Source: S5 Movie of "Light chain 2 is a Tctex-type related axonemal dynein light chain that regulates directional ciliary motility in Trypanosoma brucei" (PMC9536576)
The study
The authors use doxycycline-induced RNAi to lower LC2 in procyclic-form (insect-stage) T. brucei, a parasite with a single motile cilium, and measure growth, ciliary beating and swimming.

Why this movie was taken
It is one of three example movies of LC2-knockdown cells swimming freely, from the set of 10-second recordings used to track cell paths. The caption says only "LC2 knockdown"; it does not say whether FLAM3, a protein that holds the cilium to the cell body, was also knocked down. Phase contrast, no fluorescent marker; the cell appears dark on grey. Single panel, cropped to one cell in growth medium; the methods describe a sealed chamber 100-150 µm deep. 10x objective according to the caption (the methods say 5x). Recorded at 45 frames per second and played at the same rate; the printed clock runs from 0.000 to 9.834 s. Scale bar 10 µm.

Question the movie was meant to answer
How does a single LC2-knockdown cell move over about 10 seconds, and what happens to its position, orientation and shape?

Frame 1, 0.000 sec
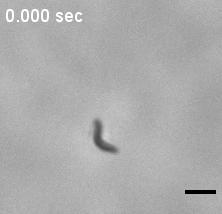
This procyclic trypanosome is a slender cell whose shape is set by a corset of microtubules beneath the membrane. Its single cilium emerges near the posterior end and runs along the body to the anterior tip, attached through a zone that includes FLAM3, so ciliary bends also flex the cell. In the axoneme, dynein arms slide neighbouring doublet microtubules to make those bends. From other work, trypanosomes normally swim cilium-tip first, driven by waves travelling from tip to base, while base-to-tip waves help them reverse or reorient. LC2 belongs to the Tctex-type light chains of the outer dynein arm; in Chlamydomonas its counterpart is needed for outer-arm assembly. Knockdown therefore asks whether a trypanosome short of LC2 can still turn dynein activity into directed travel.

The cell starts strongly flexed, its body turning by roughly 60° near the middle, with about 14 µm visible along its curve. Procyclic cells are usually nearer 20 µm, so part of it is probably tilted out of focus or too thin to resolve. One end tapers more, but with the cilium unresolved I cannot assign it as anterior. A single frame also cannot tell an active ciliary bend from a held curvature, or show whether the cell is swimming.

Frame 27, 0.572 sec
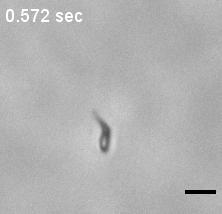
The cilium is still generating force: the cell tightens its bend, curls into a C by 0.286 s, reopens by 0.374 s, then folds so that its lower half encloses a small gap. Thermal motion could not flex a microtubule-stiffened body this far in about 0.1 s, so dynein is probably still sliding doublets, through inner arms and any outer arms left after knockdown.

This work yields little travel, as the cell's middle ends only 1-2 µm from its start. In viscous medium, opening and closing along nearly the same path largely cancels, whereas a sustained travelling wave would carry the cell along. No such wave is evident, though fast beats could be missed between these samples.

The upper end now shows a long, faint taper, making it the likelier anterior, ciliary end. The gap could be the body folded or coiled in projection, or the cilium bowed away from the body; phase contrast at this magnification cannot separate these.

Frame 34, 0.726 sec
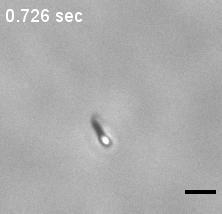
The cilium is still bending the cell actively, and there is now a hint of a travelling bend. Between 0.572 and 0.616 s the main bend shifts about 3 µm away from the tapered end while the opposite end opens into a hook; the tapered end then curls the other way by 0.682 s. If that end is the ciliary tip, this fits a brief tip-to-base wave, qualifying my earlier note that none was evident, though body rotation could mimic it.

The hook looks as thick as the body, so the enclosed gap is more likely a curled body end than a bowed-out cilium. By 0.726 s the visible length has fallen from about 14 to 11 µm, so the cell is probably rolling or tilting toward the optical axis; the intense signal in the gap is then a phase effect of that geometry, not a new structure.

The cell's centre shifts only about 1 µm, so dynein activity is reshaping and reorienting it with little travel.

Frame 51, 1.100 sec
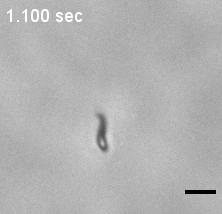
The cilium keeps flexing the tapered end while the other end changes pose more slowly. The taper is nearly straight at 0.792 s, curled by 0.858 s, straighter at 0.924 s and curled again by 0.968 s. This repetition points to continuing dynein-driven bending, though samples about 0.05 s apart are too sparse to give a beat frequency.

At 1.034 s the tip turns to the opposite side, and by 1.100 s the cell holds a shallow S. Opposed bends can now coexist, as in a propagating wave, but I cannot trace one bend along the body, so its direction stays open.

Visible length falls to about 8-9 µm, then recovers to about 12 µm as the round, intense spot narrows to a slit, supporting a body tilted out of the focal plane and now swinging back. My "enclosed gap" may therefore be no gap, but the thicker body end viewed obliquely and acting as a lens.

The cell's long axis turns roughly 20°, yet its centre moves only about 1 µm: the bending still yields reorientation rather than travel.

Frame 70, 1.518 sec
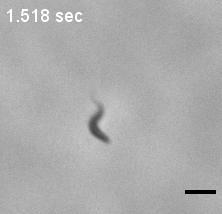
The cilium now sends a train of bends from tip to base, and the cell begins to swim. Three successive bends of the same sense arise beside the taper at about 1.17, 1.25 and 1.34 s, and each passes into the rear body over the next three or four recorded frames, roughly 11 waves per second. After a narrow pose at 1.452 s a bend of the opposite sense follows the same course, from near the taper at 1.474 s to mid-body by 1.518 s, with a reversed bend behind it at the tip. Beats faster than half the frame rate would still be misrepresented. From other work, trypanosomes that lose the outer-arm protein LC1 are left with a reverse beat and backward movement (PMC6002391), so some outer-arm function probably survives LC2 knockdown.

The bright slit vanishes by 1.232 s and about 19 µm of cell becomes traceable, so the body has swung into the focal plane; the slit returns only briefly at 1.430 s, probably as the cell rolls. The fold or coil I suggested earlier is now unlikely. The fine extension beyond the body is probably the ciliary tip, strengthening the anterior assignment.

The cell's centre advances about 3.5 µm toward that end in 0.4 s, the first clear forward travel.

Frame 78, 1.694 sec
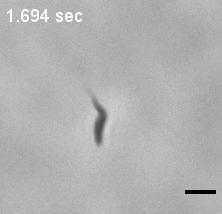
The cilium keeps its travelling waves passing from the tapered, presumed anterior end toward the posterior. At 1.584 s the main bend lies just behind the taper; over the next two consecutive recorded frames, to 1.628 s, it moves about 3-4 µm rearward, while the posterior end shifts only about 1 µm. The opposite bend follows it from near the tip and dominates by 1.694 s as the rear body straightens. Sliding of the whole cell cannot explain this order, so the case for tip-to-base propagation is stronger, and some outer-arm function probably remains.

The pose at 1.518 s nearly recurs at 1.606 s, about 0.09 s later, which matches the rate of roughly 11 waves per second in the preceding train. Each bend can be followed from one recorded frame to the next, so the direction is not an effect of sampling unless the true beat exceeds half the frame rate.

The body yields to each bend: its posterior end swings sideways about 3 µm. The cell's centre moves about 1 µm in 0.18 s, or 6-7 µm/s toward the presumed anterior, so these waves go with continued forward swimming.

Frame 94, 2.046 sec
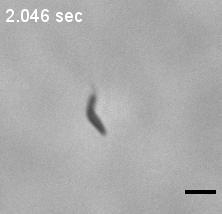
The cilium keeps sending bends from the presumed anterior tip toward the posterior, and the cell swims forward. New bends form beside the tip at about 1.78 and 1.87 s, and each moves rearward over the next three recorded frames; the second travels about 8 µm by 1.936 s, with an opposite bend following nearer the tip. Between 1.980 and 2.046 s that opposite sense of bend moves rearward in turn, by about 3 µm, into mid-body. The leading bend that reappears near the tip between these steps is therefore a newly formed one, and no reversal of propagation is seen.

The body's centre advances about 2.7 µm in 0.35 s, mainly toward the anterior and partly sideways, at 7-8 µm/s. The posterior end creeps about 3 µm the same way. The visible length falls from about 21 to 17 µm, so curvature or tilt adds to the posterior's movement, but the advance continues that of the preceding wave train and so probably reflects thrust.

The rear body swings roughly 40°, much of it with the final bend, so this is probably recoil against the cilium rather than a lasting turn.

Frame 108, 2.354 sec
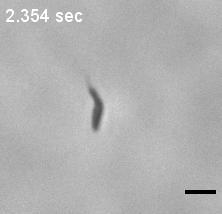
The cilium continues to send bends from the presumed anterior tip rearward, and the cell keeps advancing. A bend just behind the tip at 2.200 s moves about 5 µm farther back by 2.244 s, with an opposite bend following it; by 2.354 s a bend of that second sense occupies mid-body. Similar S-shaped poses at 2.156 and 2.244 s, about 0.09 s apart, keep the rhythm of roughly 11 waves per second.

Both ends shift forward, the tip by about 2-3 µm and the posterior by 1-2 µm, so length recovery alone cannot explain the gain. The centre has moved nearly 9 µm toward the presumed anterior since 1.100 s, about 6.5 µm/s, with wave trains running throughout. This strengthens the case for thrust from tip-to-base waves, although flow of the medium cannot be excluded.

The rear body swings nearly 50°, yet the end-to-end axis changes little, supporting recoil over turning. A bright slit appears there at 2.310 s and is gone by 2.354 s, probably because the body rolls or tilts as it bends.

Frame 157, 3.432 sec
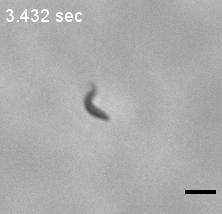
The cell stops swimming as the cilium's regular tip-to-base train breaks down. The centre gains about 1 µm more by 2.5-2.6 s and then hardly moves for 0.8 s, after 1.4 s of travel at about 6.5 µm/s. Bending continues: a bend still passes from the tip into the body at 2.706-2.794 s, but the poses change more slowly, and from about 3.10 to 3.21 s the cell holds nearly one shape.

The wave direction then appears to reverse. From about 3.26 s the main bend shifts toward the tip over consecutive frames, and a bend of the opposite sense grows behind it in the rear body. By 3.432 s that second bend occupies mid-body and the rear has swung about 35-40°. In other work base-to-tip waves accompany reversal or reorientation, which fits turning without travel, although a roll of the curved body could contribute.

A bright slit comes and goes in the rear body, consistent with rolling or tilting. Dynein can therefore still drive bends of both senses, but the loss of an orderly tip-to-base train probably explains the lost travel; swimming along the optical axis is another possibility.

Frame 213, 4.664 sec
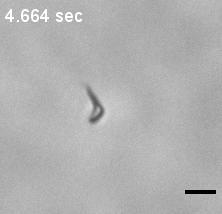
The cell holds one curve for most of this interval, then a base-to-tip bend reverses it without travel. Through about 4.25 s the mid-body curves in the same sense in every recorded frame, while the anterior end uncurls slowly from hooked to nearly straight. The change from frame to frame is small, so this is a sustained curvature with little ciliary oscillation visible, rather than a repeatedly sampled beat phase.

From 4.268 to 4.444 s that bend slides about 5 µm toward the tip, and an opposite bend forms behind it and follows it out. By 4.466 s the rear body has swung roughly 60° and the tip hooks the other way. This order fits an active base-to-tip wave, the type that in other work reorients the cell. The rear then swings further and the main curve is reversed by 4.664 s; a roll of the curved cell may add to this last step, since the slit's return in the rear body fits a roll.

At 4.664 s a thin strand bridges the bend's concave side, so I was too quick to favour a purely optical slit: a locally bowed-out cilium is again possible. The cell's centre has moved only about 1 µm, so the wave reorients the cell with little net travel.

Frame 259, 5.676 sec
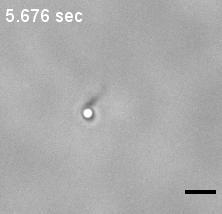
The cell turns its rear body out of the focal plane while the cilium keeps bending the anterior end. By 5.500 s the thick posterior shortens into an intense spot, and by 5.676 s it is a round, dark-rimmed disc about 3 µm across with a faint anterior trailing from it. This is best explained by the body seen nearly end-on and acting as a lens, rather than by swelling.

Beforehand, the cell holds almost the same bent pose until about 4.93 s, then its rear body sweeps roughly 90° by 5.346 s, and the main curve reverses after a narrow, nearly straight pose at 4.994 s. That order favours a roll of a curved cell, probably driven by a three-dimensional beat, though an active counter-bend could contribute. The strand persists to about 4.93 s, is lost as the cell turns edge-on, and a similar strand and slit return in the rear body at about 5.24-5.39 s. Its return with a particular view of the body fits either a rolled body or a bowed-out cilium, so the latter remains unproven.

The tip hooks at 5.500 s and is straighter by 5.676 s, so dynein is probably still working. Net travel in the plane is only about 1 µm; movement in depth cannot be measured.

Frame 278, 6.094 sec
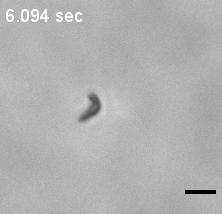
The cilium turns the cell in three dimensions: the thick rear body, end-on until 5.742 s, swings back toward the focal plane. It is a short C with a bright slit at 5.808 s and a dark, slender rod about 10 µm long by 5.896 s. This rapid return confirms foreshortening, not swelling. Thermal rotation of a cell this long would be far slower, so dynein is probably still driving it.

As the rear comes into view, the faint anterior extension is lost and a bright spot appears at the opposite end of the rod, so the front probably now points along the optical axis. With the cilium tip out of sight, end identity is less secure and wave direction untestable.

From 5.962 to 6.094 s the nearly straight body becomes a boomerang bent by about 90° as the spot fades. An active bend could do this, but so could an already bent cell rolling into profile. The visible centre shifts only about 2 µm, much of it from the changed projection, so reorientation again outweighs travel in the plane.

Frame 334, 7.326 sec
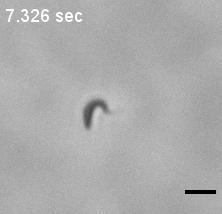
The cell carries its curvature through a three-dimensional turn, and the cilium then resumes tip-to-base waves on the anterior end. The body passes from a bend facing one side, through a nearly straight, edge-on pose held at 6.292-6.580 s, to a C facing the opposite side by 6.710 s. The last step takes only about 0.1 s, and the bright spot moves from the body's end to the apex of that C, so a different segment now probably points along the optical axis. A roll about the long axis explains this best, though an active counter-bend could contribute.

By 7.018 s the faint taper has re-emerged on the side where the spot first sat, supporting my inference that the front had pointed out of plane and restoring the anterior assignment. From then on the anterior hooks about every 0.09 s: a hook forms at the tip at 7.128 s, again at 7.216 s and at 7.304 s, and each time moves back toward mid-body over the next two or three recorded frames. This is the rate and direction of the waves seen while the cell swam at 1.1-2.4 s.

The cell's centre is nearly still until about 7.1 s and then moves about 1.5 µm toward the anterior by 7.326 s, so the returning waves may again be giving thrust.

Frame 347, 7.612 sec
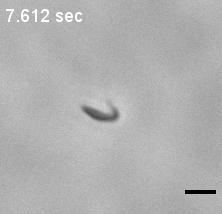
The cell rolls about its long axis while the cilium sends repeated bends back from the anterior tip. At 7.326 and 7.414 s the anterior hooks to one side, and between these poses a hook forms at the tip and passes rearward over consecutive frames, at about 10 waves per second. A bright spot sits there at 7.480 s, as the bend probably points along the optical axis; by 7.524-7.546 s the tip hooks to the opposite side, the spot returns at 7.568 s, and by 7.612 s the reversed hook is large. That order fits a rotating bend plane better than a flat counter-bend, although a three-dimensional beat could contribute.

The rear body meanwhile turns about 100° in one sense, more than the back-and-forth recoil seen earlier, and its posterior end sweeps about 7 µm. The cell's centre moves about 1.5-2.5 µm toward the anterior in 0.29 s, roughly 5 µm/s or more. Part of this may come from segments swinging into view, but it coincides with tip-to-base waves, as the earlier forward travel did. Normal trypanosomes also roll as they swim, so this cell seems to regain rotation and forward movement together.

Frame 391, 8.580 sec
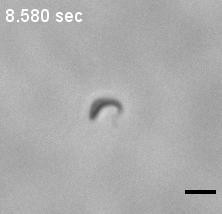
The cilium replaces a bend held on one side with an active counter-bend that spreads from base to tip and turns the rear body. Quick anterior bending and a last 1-2 µm of forward movement end by about 7.9 s. The main bend then sits in mid-body and keeps nearly the same V from about 8.03 to 8.25 s, changing little from one recorded frame to the next. From 8.25 s it slides toward the tip; at 8.426 s it is a sharp bend close to the tip, while the body behind it arches the opposite way. By 8.580 s that opposite curve occupies most of the cell.

The S-shaped intermediates and their smooth order over consecutive frames favour a base-to-tip wave over rolling alone. In other work such waves accompany reversal or reorientation, which matches a cell that turns here without travelling.

At 7.766 s a fine strand encloses a bright slit in the rear body, again allowing a locally bowed-out cilium, though a rolled body could look similar; the strand is indistinct by 8.426 s.

The rear swings roughly 100° in the last 0.3 s, yet the centre shifts less than 1 µm in that time.

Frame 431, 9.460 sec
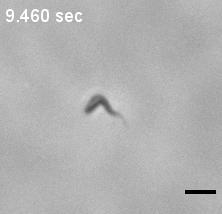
The cell keeps one main bend at mid-body while its cilium works mostly on the anterior end. After the broad arch at 8.580 s narrows to a tighter fold at 8.734 s, it opens into a V whose sense and rear-arm angle stay similar from 8.866 s onward. The anterior curls slightly inward by 9.020 s and straightens slowly by 9.306 s, changing little from frame to frame. This is a sustained curvature with small dynein-driven bends superimposed, as in the hold before 4.25 s, rather than a fast beat caught at one phase.

From about 9.35 s a small bend separates from the front of the main curve and moves out along the anterior arm over consecutive frames, and an opposite bend follows it to lie near the fine tip at 9.460 s, giving an S. This is a small base-to-tip wave confined to the anterior half, and the rear body is barely turned by it.

Visible length dips to about 16 µm, then recovers to about 20 µm, probably as the anterior swings into focus. The posterior end and bend shift 2-3 µm while the tip reaches outward, but the centre moves only about 1 µm, so the cell reshapes with little net travel.

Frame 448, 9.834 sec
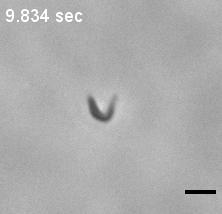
The cilium flips the cell's curvature by a base-to-tip wave. The small counter-bend near the tip at 9.460 s runs out at the tip by 9.526 s, and the mid-body bend holds nearly the same pose through 9.636 s. That bend then moves toward the tip over consecutive frames, about 3-4 µm by 9.768 s, while the rear body straightens and arches the opposite way. By 9.834 s the opposite curve fills the visible cell and the old bend is gone. The same order at 8.25-8.58 s makes this a repeated behaviour, although some rolling could accompany it.

The rear swings about 120° in 0.2 s, yet the centre moves only about 1 µm. A fine strand beside the slit again permits a locally bowed-out cilium. Over the recording this LC2-knockdown cell has kept bending and turning, but it has swum forward only in two short runs, at about 1.1-2.5 and 6.9-7.8 s, both with tip-to-base waves. Switching of wave direction may explain why the travel was not sustained.

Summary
In this cell, dynein arms slide the cilium's doublet microtubules, and attachment passes the resulting bends to the microtubule-stiffened body. Bending persists through most of the recording, through inner arms and any outer arms left after knockdown.

For the first 1.1 s the cell flexes and tilts and moves only about 2 µm. From about 1.1 to 2.5 s bends pass from the presumed ciliary tip toward the base at roughly 11 per second, and the cell swims about 9 µm toward its tapered, presumed anterior end. It then stops. The bend moves toward the tip at about 3.26-3.43 s, one curve is held to about 4.25 s, and a base-to-tip wave reverses it by 4.44 s. The cell swings its rear body end-on by 5.676 s and returns toward the focal plane by 5.896 s. Tip-to-base waves resume at about 7.0 s, and the centre moves about 4 µm between 6.9 and 7.8 s as the cell rolls. Base-to-tip waves at 8.25-8.58 and 9.64-9.83 s then turn it on the spot.

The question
The cell moves in short runs, not steadily. Nearly all its displacement comes from one run of about 9 µm at 6.5 µm/s and a second of about 4 µm at about 5 µm/s; between and after them the centre stays within about 2 µm for seconds. Similar poses at 0.000 and 3.432 s, with bend and posterior end both shifted about 11 µm, show the first run is not just reshaping. The second is less certain, because the anterior is coming back into view. Net displacement is about 9-10 µm. The rear arm ends pointing nearly opposite to its 3.432 s direction. Shape varies among S, C and V, with an end-on disc at 5.676 s.

Depth movement and flow of the medium are unmeasured, though the camera field itself does not shift. One cell without a matched control cannot show that LC2 loss causes this behaviour.

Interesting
1. Travel follows wave direction. Both runs coincide with tip-to-base trains at about 11 waves per second, while base-to-tip waves at 3.26-3.43, 4.27-4.44, 8.25-8.58 and 9.64-9.83 s accompany turning on the spot. Loss of the outer-arm protein LC1 is reported to leave trypanosomes with a reverse beat (PMC6002391); LC2 knockdown here might destabilise wave direction rather than abolish forward waves. Confidence is moderate to high for the association, low for the cause. Filming control and knockdown cells at several hundred frames per second, with neighbouring particles to measure flow, would test it.

2. One-sided curvature is held at about 3.6-4.25, 4.66-4.93 and 8.87-9.35 s, with only slow change at the anterior end in consecutive frames, so it is not an effect of sparse sampling. Each of these holds ends in a base-to-tip wave or a roll. The holds might be pauses before the beat changes mode, or a static bend left by reduced outer-arm activity. Confidence is moderate for the holds, low for the cause. Measuring pause length before each reversal in control, knockdown and RNAi-resistant LC2 rescue cells would separate these.

3. A fine strand beside a bright slit at 4.6-4.93, near 5.3, at 7.766 and near 9.7 s may be a cilium locally bowed away from the body, perhaps through altered bending force or weakened FLAM3 attachment. The long free cilium visible in this study's FLAM3-LC2 double-knockdown movie is not seen here, which argues against complete detachment. Confidence is low because a rolled body could look similar. High-magnification imaging with membrane and axoneme markers, plus confirmation of FLAM3 status, would distinguish these.

